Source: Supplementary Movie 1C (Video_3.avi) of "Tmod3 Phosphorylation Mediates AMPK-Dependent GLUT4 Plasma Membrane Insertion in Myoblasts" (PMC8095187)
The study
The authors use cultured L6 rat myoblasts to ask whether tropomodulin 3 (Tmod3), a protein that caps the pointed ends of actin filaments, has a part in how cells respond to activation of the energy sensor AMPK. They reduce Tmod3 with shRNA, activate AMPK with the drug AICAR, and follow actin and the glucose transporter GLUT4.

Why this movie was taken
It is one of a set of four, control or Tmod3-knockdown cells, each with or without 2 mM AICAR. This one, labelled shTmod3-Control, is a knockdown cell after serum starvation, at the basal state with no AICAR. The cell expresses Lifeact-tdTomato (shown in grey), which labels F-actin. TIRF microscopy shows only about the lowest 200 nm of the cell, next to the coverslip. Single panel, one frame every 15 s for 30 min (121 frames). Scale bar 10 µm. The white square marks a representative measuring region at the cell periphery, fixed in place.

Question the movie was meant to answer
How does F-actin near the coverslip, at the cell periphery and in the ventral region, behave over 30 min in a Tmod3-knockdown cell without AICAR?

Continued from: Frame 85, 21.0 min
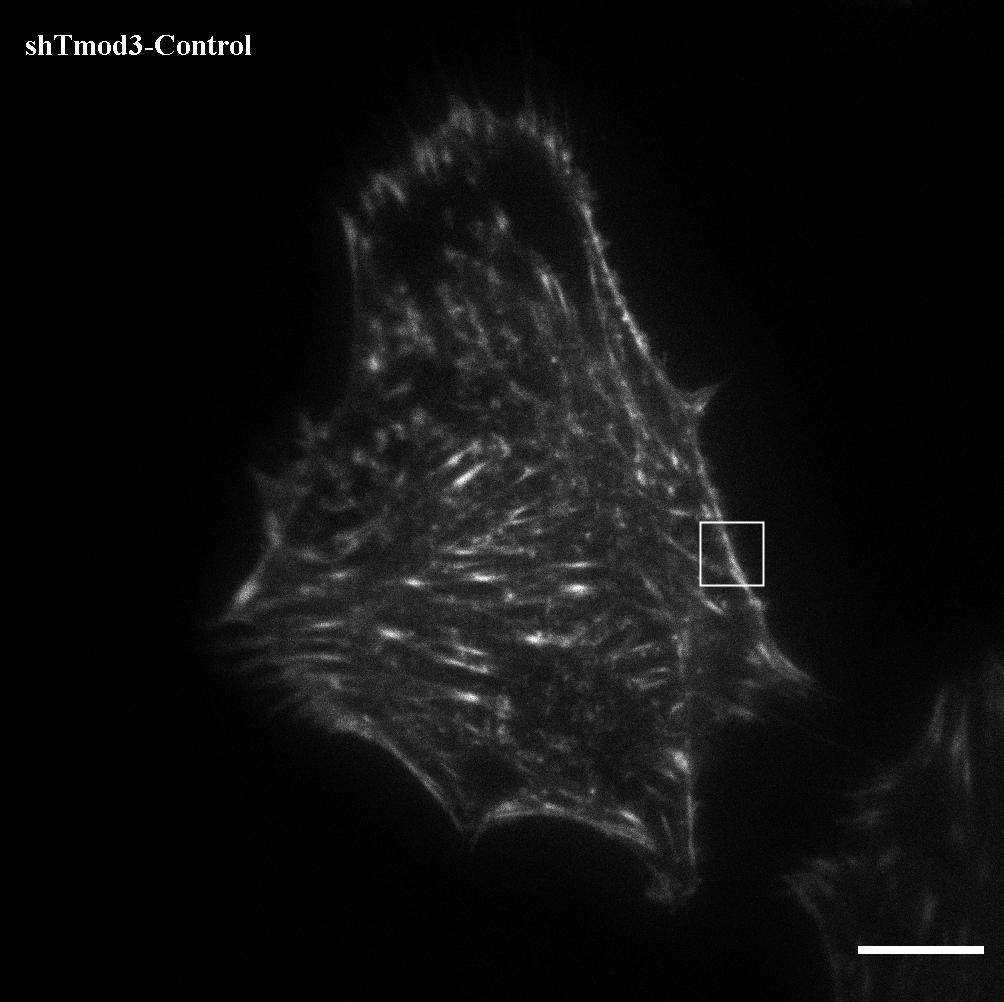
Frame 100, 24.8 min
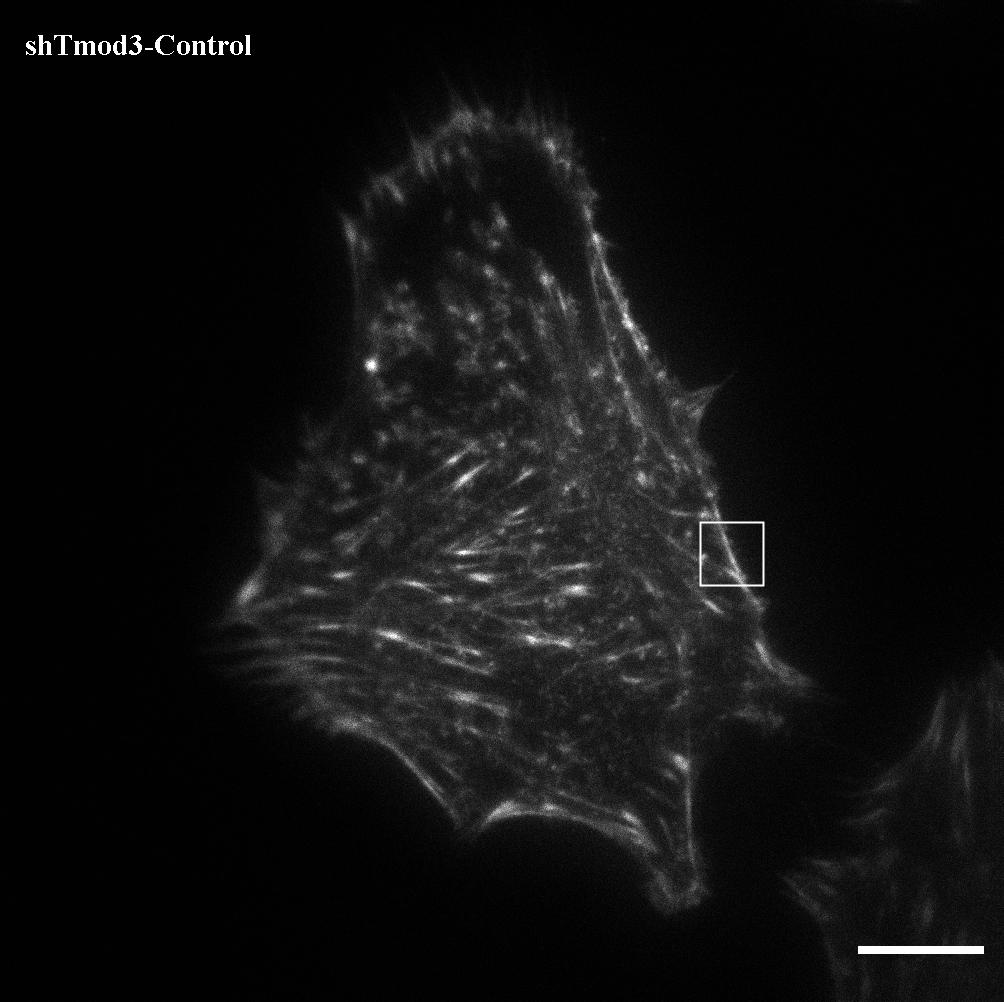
The knockdown cell keeps its contractile framework steady and confines change to weakly anchored actin and to its corners. On the cell margin, where the spike-tipped arm curves down toward the lobe, a punctum that was already faintly visible at 21 min becomes a compact, bright F-actin focus from about 23.0 min and stays in place. This persistence fits a podosome-like or adhesion-linked actin core better than a brief endocytic patch, but without a second marker its identity is a guess.

Toward the pointed end beside the lobe, more of the curled filaments give way to short streaks pointing at the central bundles, and thin fibres again link some segments. Myosin is probably still aligning loose filaments, with links forming and dissolving between lasting anchors. The pointed end itself has almost stopped drawing in.

The freed corner's tip stops retracting. Just below it, a ragged lip extends about 2 µm, probably local branched assembly resuming. A faint thread still spans the gap toward the neighbour, so some link between the cells survives the retraction. The adjacent bottom corner rounds into a brighter tuft; the other keeps its length. The measured edge bundle stays continuous and in place.

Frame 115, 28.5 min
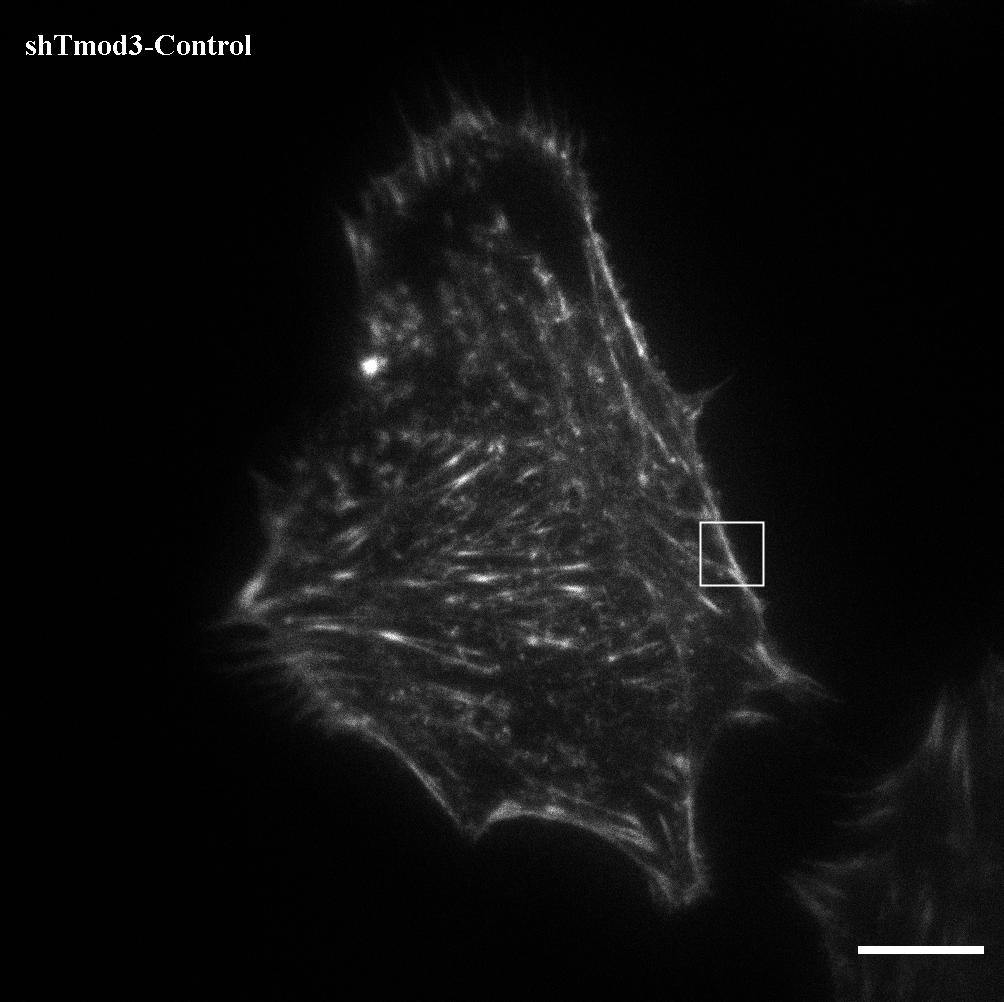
The knockdown cell keeps feeding actin into one fixed focus while it tightens and thins its ventral bundles. The margin focus brightens in steps, with a pause at about 26–27.8 min, and widens from about 1 µm to roughly 1.6 µm with a small shoulder by 28.5 min. Sustained local assembly probably outpaces disassembly there. Over five minutes of persistence and growth make a brief endocytic patch still less likely, but an actin-rich aggregate or a podosome-like core are both possible.

In the centre, neighbouring segments join into longer, straight parallel bundles from about 26.5 min, which probably reflects alignment and crosslinking under myosin pull. Some lower segments noted as anchored at 17.5 min now dim and break up, so that anchorage was not permanent.

The lobe's flank bundle becomes smoother and more continuous, and F-actin thickens into a bright V at the adjoining pointed end, as if tension gathers at an anchor there. The freed corner sharpens into a thin spike whose tip creeps out by up to 1 µm, while its ragged lip shrinks to a streak. Broad protrusion has therefore ended, but the tip is not retracting. The measured edge bundle stays in place, so basal F-actin there remains positionally stable despite turnover elsewhere.

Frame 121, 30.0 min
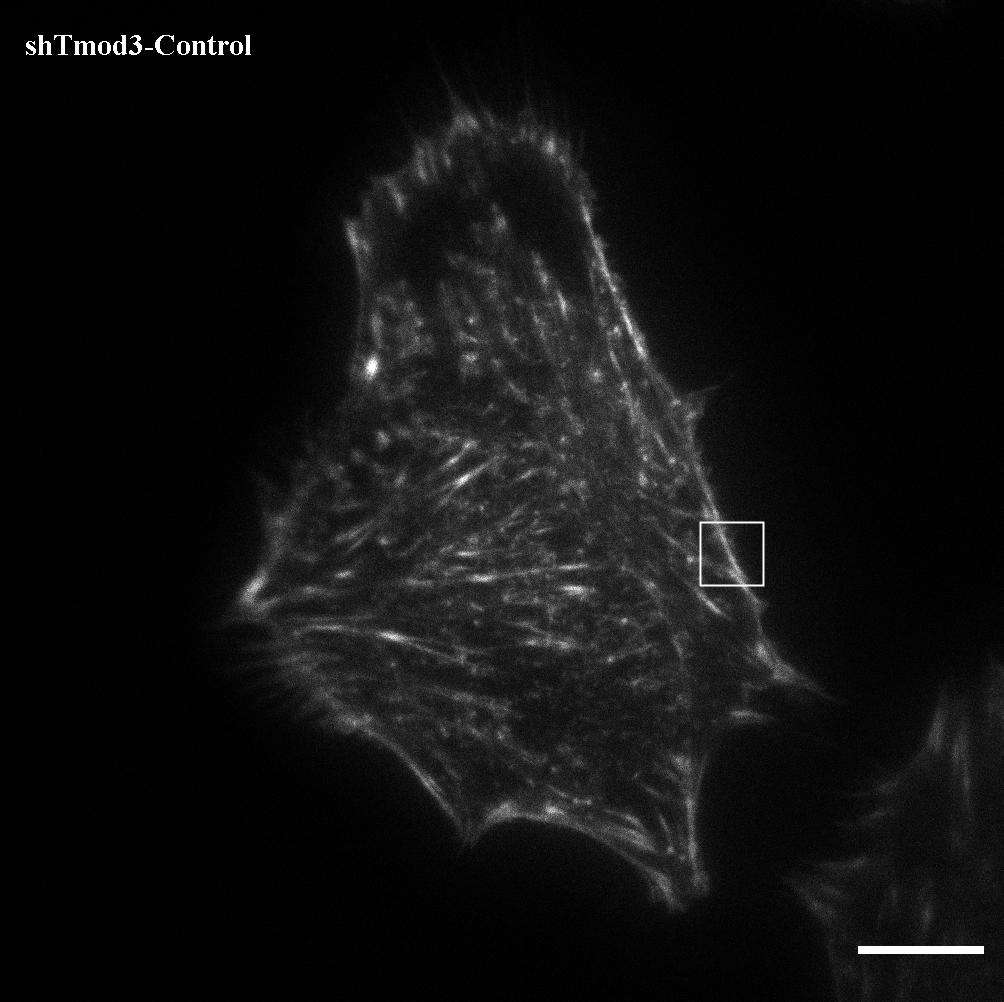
The knockdown cell ends the movie drawing loose actin into line with its existing tension-bearing bundles. Across the centre, neighbouring segments merge into one nearly continuous straight fibre by about 29.2–29.5 min while its bright parts stay put, probably through alignment and crosslinking between anchors. Just below, a bright segment thins and dims, so assembly and loss still run side by side.

The margin focus stops growing, then narrows and elongates by 30.0 min, as a thin edge bundle becomes visible running from it along the margin of the spike-tipped arm. That favours an actin-rich anchor under tension over the podosome-like core I suggested, though its identity remains unproven.

The freed corner keeps its spike, and the measured edge bundle remains in place. Over 30 min without AICAR, this cell thus shows a positionally stable measured periphery, with continual ventral and corner remodelling; one cell cannot show what Tmod3 loss contributes.

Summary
This starved knockdown myoblast balances myosin tension on anchored bundles against continual actin assembly and disassembly. By about 4 min a broad link with the neighbour is gone. The link was as dim as the neighbour and continuous with it, so the neighbour probably withdrew it. This cell's adjacent corner then spreads into a foot that is farthest out at about 17 min, probably by branched assembly, withdraws about 3 µm by 21 min and ends as a thin spike. On the opposite side, the pointed end beside the lobe draws in by 3–4 µm, about half of it between 10.5 and 16.5 min.

Ventral segments link and unlink, and a local haze fills one dark zone at 14.0–14.5 min, then mostly clears within about 3 min. Individual bundles come and go, but as a group they keep nearly the same contrast against the actin around them until the last few minutes. Their dimming by about a third is shared with that actin, so it is probably partly bleaching. Tension, adhesion release and local assembly probably drive these changes, but Lifeact alone shows none of them directly.

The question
The movie answers this partly. At the measured periphery, an F-actin bundle persists and shifts by less than 0.3 µm from 0.0 to 30.0 min. Mean signal there falls by about a quarter, much as in the whole cell, so there is no basal build-up of peripheral F-actin. This stability is local: toward the small spike the edge moves inward by nearly 1 µm, and on the other side the flank bows out 1–1.5 µm by 17.5 min and partly returns. Ventral F-actin remodels throughout, also without sustained build-up. Bleaching and changing distance from the coverslip prevent a firm reading of total F-actin.

The scrambled-control cell in the set also keeps an edge bundle without sustained build-up in its square, and that bundle shifts by roughly 0.5 µm after allowing for drift. Stability in this cell is therefore not clearly an effect of Tmod3 loss, with one cell for each condition. In adipocytes, Tmod3 knockdown likewise left basal glucose uptake and surface GLUT4 unchanged (PMC4354152), but those are other cells and other readouts.

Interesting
First, an F-actin focus forms on the margin of the spike-tipped arm, brightening from about 21 min, compact by 23 min and largest at about 28.5 min, then elongates along an edge bundle. It could be a new tension-bearing anchor; I am moderately confident, and an aggregate remains possible. Imaging paxillin or vinculin alongside Tks5, then inhibiting myosin, would separate anchor from podosome.

Second, the corner spreads as the neighbour's process leaves it, then withdraws. Loss of contact may permit Arp2/3-driven protrusion until contraction returns. The cycle is clear, its cause a guess. CK-666 and laser cutting of such links, with a membrane marker to show ownership, would test it.

Third, the pointed end retreats fastest while the foot and its flank spread on the other side, and slows once the foot withdraws. Tension or membrane may be shared across the cell, as in a brief attempt at front–rear polarity; my confidence is low. Traction microscopy with TIRF and a membrane marker, in several control and knockdown cells, would test this and exclude lifting.

